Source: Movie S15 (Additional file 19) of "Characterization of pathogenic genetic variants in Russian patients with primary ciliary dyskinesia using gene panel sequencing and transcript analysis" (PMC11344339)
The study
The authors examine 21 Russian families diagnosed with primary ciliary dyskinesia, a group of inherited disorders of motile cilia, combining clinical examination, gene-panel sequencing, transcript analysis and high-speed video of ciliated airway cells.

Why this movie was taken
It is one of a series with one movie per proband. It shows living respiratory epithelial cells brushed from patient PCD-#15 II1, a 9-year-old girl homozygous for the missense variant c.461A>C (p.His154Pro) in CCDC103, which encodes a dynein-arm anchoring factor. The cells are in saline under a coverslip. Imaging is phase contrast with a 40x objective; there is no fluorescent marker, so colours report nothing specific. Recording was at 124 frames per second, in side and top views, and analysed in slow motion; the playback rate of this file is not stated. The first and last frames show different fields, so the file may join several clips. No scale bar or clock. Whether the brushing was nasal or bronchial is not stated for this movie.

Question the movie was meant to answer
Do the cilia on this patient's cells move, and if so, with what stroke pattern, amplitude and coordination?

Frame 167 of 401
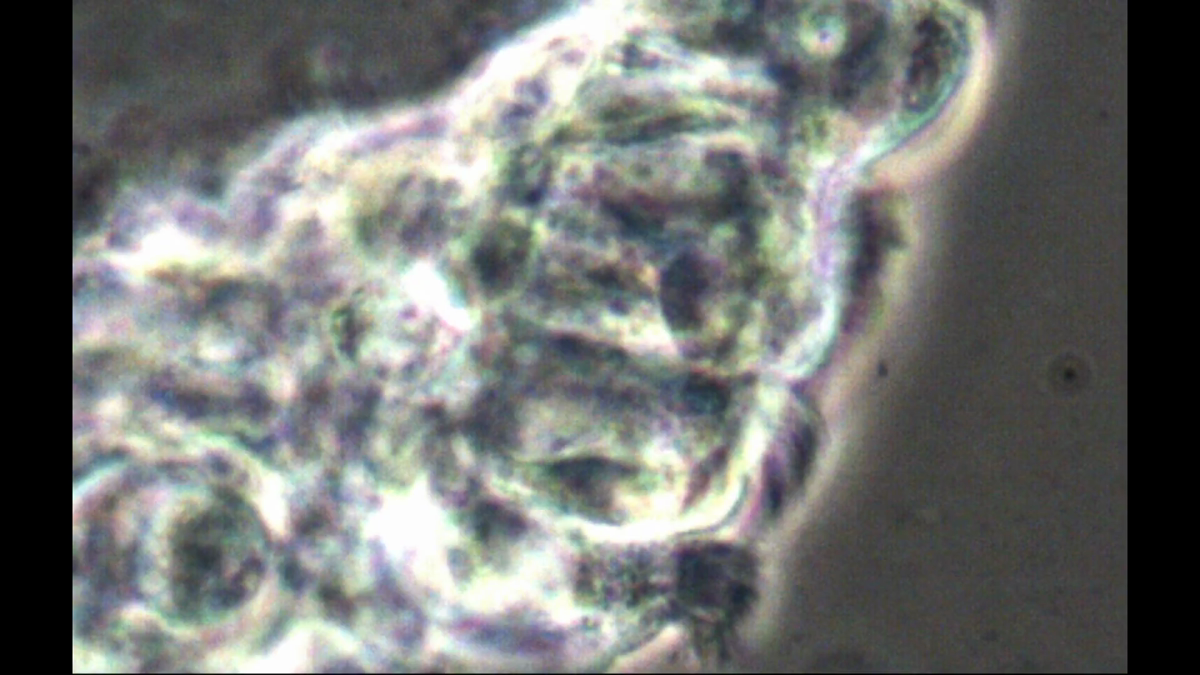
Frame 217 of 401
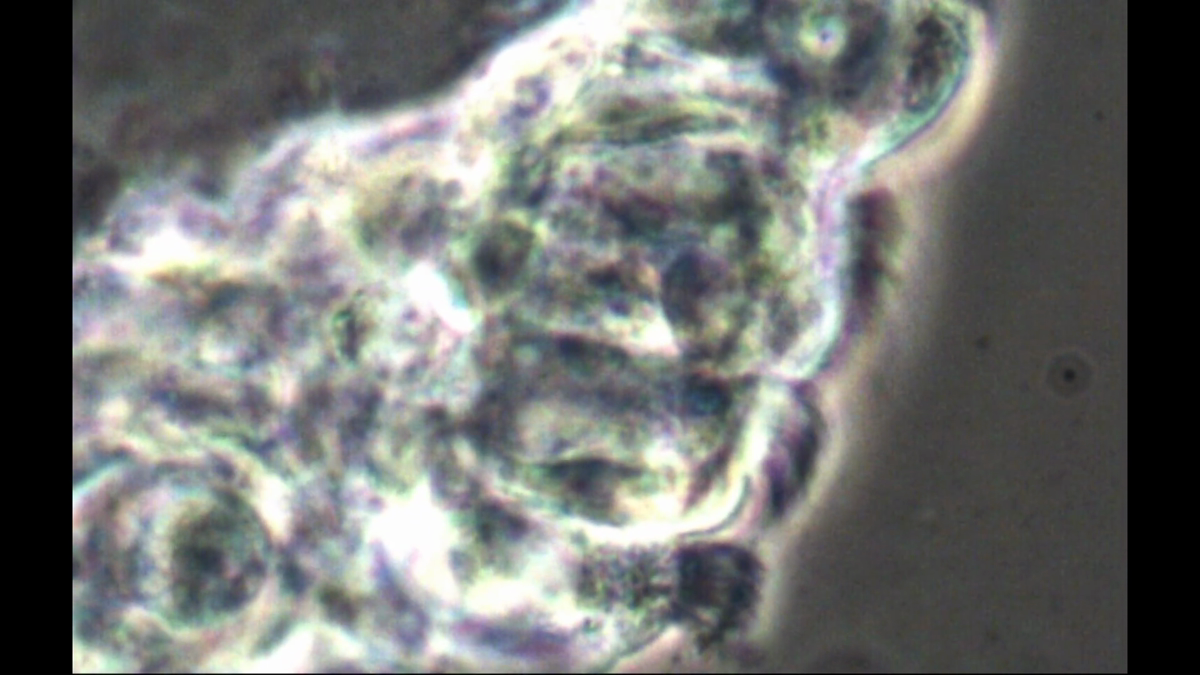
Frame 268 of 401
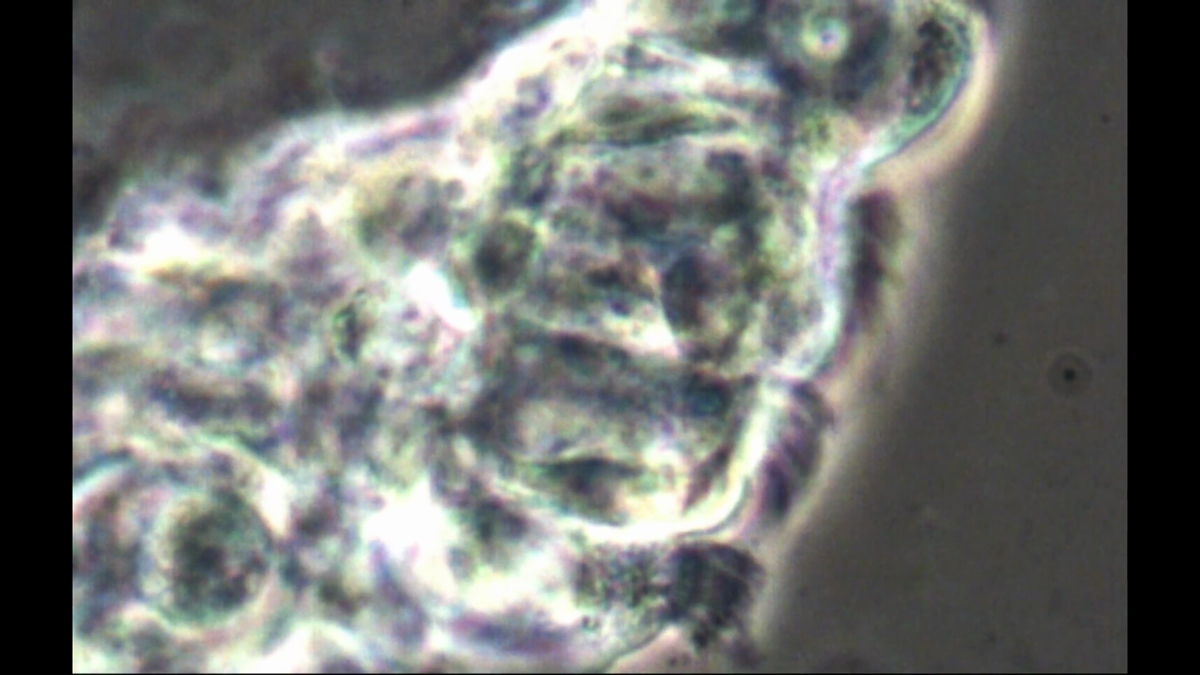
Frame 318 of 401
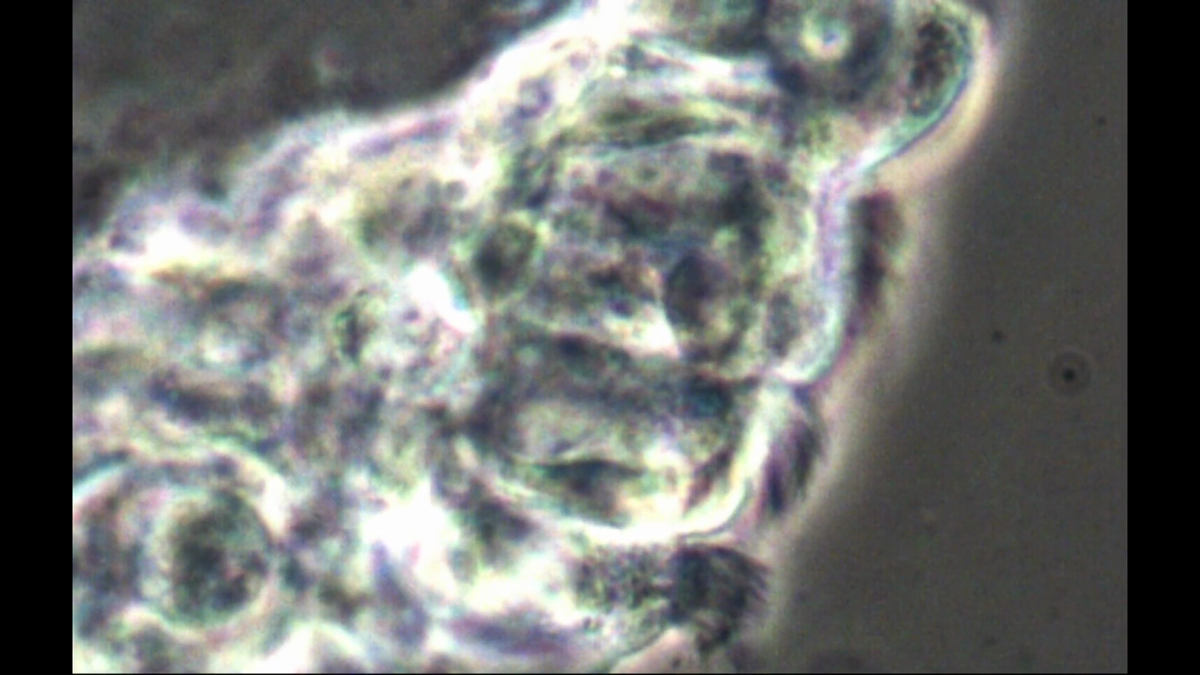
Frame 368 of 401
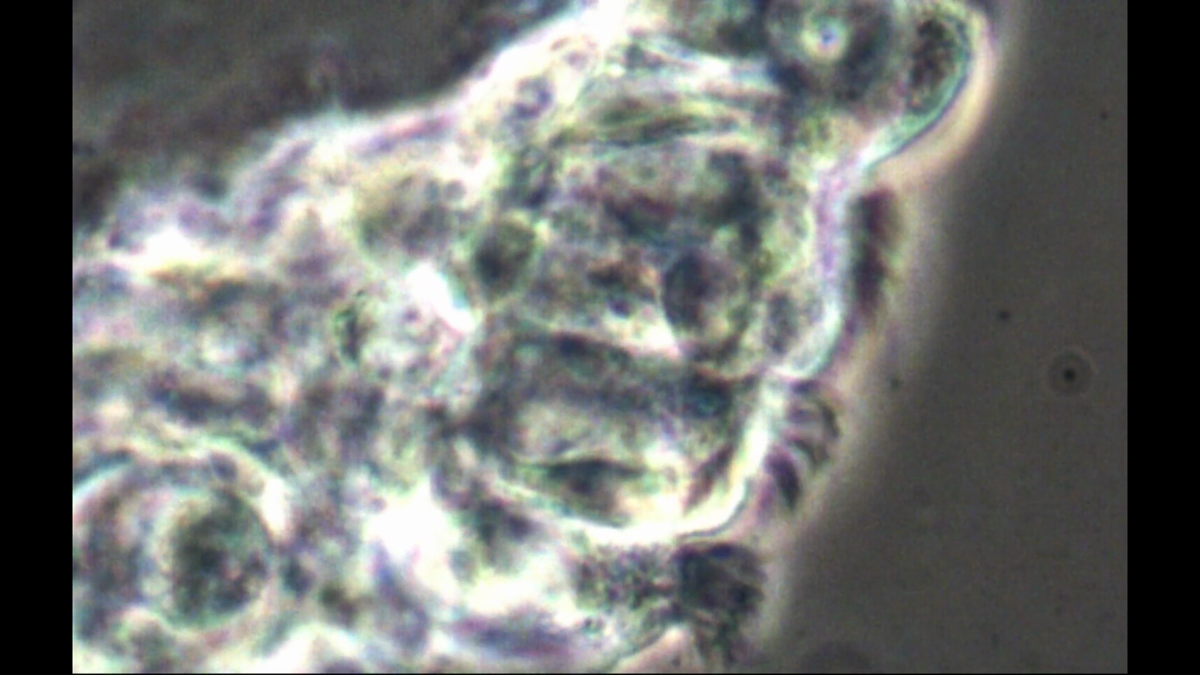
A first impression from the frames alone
The slow tuft behaves like a two-state switch with nearly equal dwells, rather than a uniformly slowed beat. The tuft holds a compact posture, switches fast, holds a spread posture and switches back. Noted switches fall near frames 170, 186, 201, 216, 230, 244, 260, 275, 289, 304, 318, 333, 348, 363, 379 and 392, so each posture lasts about 13-16 frames and neither dwells consistently longer. A normal beat divides unequally into power and recovery strokes. A uniformly underpowered motor should stretch the whole cycle, yet here the transitions stay quick and the time goes into the two ends. One guess is that too few working dynein arms delay the reversal of sliding from one side of the axoneme to the other, while sliding itself stays fast once it starts. Low ATP after brushing damage or tip entanglement are alternatives. The equal, low-jitter dwells are the detail the slow average rate does not explain.

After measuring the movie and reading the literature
A slow ciliated tuft, but not a switch
In a child with a CCDC103 mutation, one airway cell's cilia beat about 2.6 times more slowly than the next tuft, truly pausing at only one end of the stroke: they return slowly, creep on, then snap back, so this is not a two-position switch.

What could not be tested comes first: there is no healthy control, no dynein staining of this patient's cells, and no second cell showing the waveform. The finding is one tuft followed for eight cycles, and its cause is open.

A normal airway cilium sweeps one way, returns, and may pause after either stroke. The first reader proposed that a slow tuft in a CCDC103 His154Pro patient instead flips fast between two equally held postures.

Their timing was right. After registration and removal of 36 duplicated frames among 235, the tuft crosses mid-stroke at the listed frames. Half-cycles last 12.9±0.7 and 12.2±0.5 unique frames, and the period varies by 2%. The next tuft's period is 9.6 frames against 25.3. No phase locking was detected, with few events.

The switch itself fails two tests. Movement into the compact posture takes 2.2 frames, and movement out takes 7.8; the first was shorter in 8 of 8 cycles. I then compared early and late images within each supposed dwell. The compact posture is a true hold, with repeatable change only 0.02 of the full stroke difference. The spread posture changes by 0.49, in the same direction in 7 of 7 cycles, and by about a third in two separate parts of the tuft, again 7 of 7. So one dwell is real and the other is creeping motion, which the reader had named as a refutation. Equal half-cycles arise partly because slow motion is counted as dwell; at the right edge the plateaus are 9.0 and 4.2 frames.

The same tests also went against my first reading, that this is the neighbour's beat simply slowed. Resampled to the neighbour's frames per cycle, the slow tuft keeps a slow/fast ratio of 2.5, against 1.4 in the neighbour, and the neighbour does not hold. The remaining description is a slow, asymmetric beat with a pause after one stroke. Which stroke is the power stroke is unknown.

Near-equal slow half-cycles occur in one of five other movies opened (ZMYND10), beside unequal ones; another movie has slow unequal tufts.

Pauses and stroke durations are established beat measures in PCD (PMC3562218). His154Pro is reported with partial arm loss and 0-16.3 Hz beating, and damaged epithelium also beats slowly. The tuft sits at a torn corner with clumped tips, so damage or entanglement is not excluded. The source paper reports asynchrony and low amplitude, with no waveform in the passages or figures seen.

What is left as new is small: one tuft that pauses at one end only. Many cells at full frame rate, with staining and cooled healthy cells, would test it.

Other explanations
1. Two-state switch, delayed reversal with fast sliding at both switches. For: compact hold is real (0.02), half-cycles near equal, CV 2%. Against: slow exit in 8 of 8 cycles, creep in the spread posture in 7 of 7. About 5%.
2. One-sided delay: reversal held up only at the compact end, or unequal motor output on the two sides. For: one true hold and one slow direction, neither seen to this degree in the neighbour. Against: one cell; projection could hide motion in the compact posture. About 12%.
3. Local damage or low ATP as the cause of slowing. Compatible with the best reading; not tested.
4. Tip entanglement: a dark clump moves with the lower tips, and could hold or delay them. Not excluded; about 10%.
5. Driving by neighbours or tissue shake: own period, persists after registration, no phase locking detected (R=0.13, n=7; R=0.26, n=8; small n). Under 3%.
6. Duplicated frames: removed, result stays. Under 2%.

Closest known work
Nearest: PMC3562218 (opened, passages): measures power and recovery durations and pauses after each stroke in nasal cilia of PCD and non-PCD patients; frequency tended to be lower with outer-arm defects. Same: pauses and stroke times as beat measures. Left over: one His154Pro tuft with one hold and a creeping opposite end; I found no report of it in the passages read.
PMC4518667 (opened): 11 children homozygous for His154Pro; partial arm defects, 10.6 Hz mean, range 0-16.3. Abstract only, no waveform.
PMC8471803 (opened, passages): review; cites slow, dyskinetic beating in disrupted epithelium.
PMC7817014 (opened, passages): Cfap53 and Dnah9 mouse mutants, reduced beat frequency and angle.
PMC6249098 (opened, passages): switch-point review; the passages read report no such dwells.
PMC3555703, PMC10527713 (opened, passages): methods or controls only.

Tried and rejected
Uniform slowing of the neighbour's beat: came out against (2.5 against 1.4 slow/fast at matched sampling). Tip-centroid tracking: moved in the compact hold too, not used. Image-speed curve: noisy, not used. Bimodality coefficient: 0.68 against 0.667 for a sine and 0.75 for the neighbour, not diagnostic. Upper-edge region: poor trace with spurious events. Neighbour's low plateau: only 6 usable segments of about 3 frames, so its creep value is weak. Stretch ratios between tufts (fast 1.6x, slow 4.0x, plateaus 2.0x and 3.5x): loose, as the neighbour's fast stroke is 1-2 frames. HYDIN clip 2: whole-tissue motion, weak negative. Clip 1 slow region: overlaps a debris margin, so its 14/7 ratio is weak.

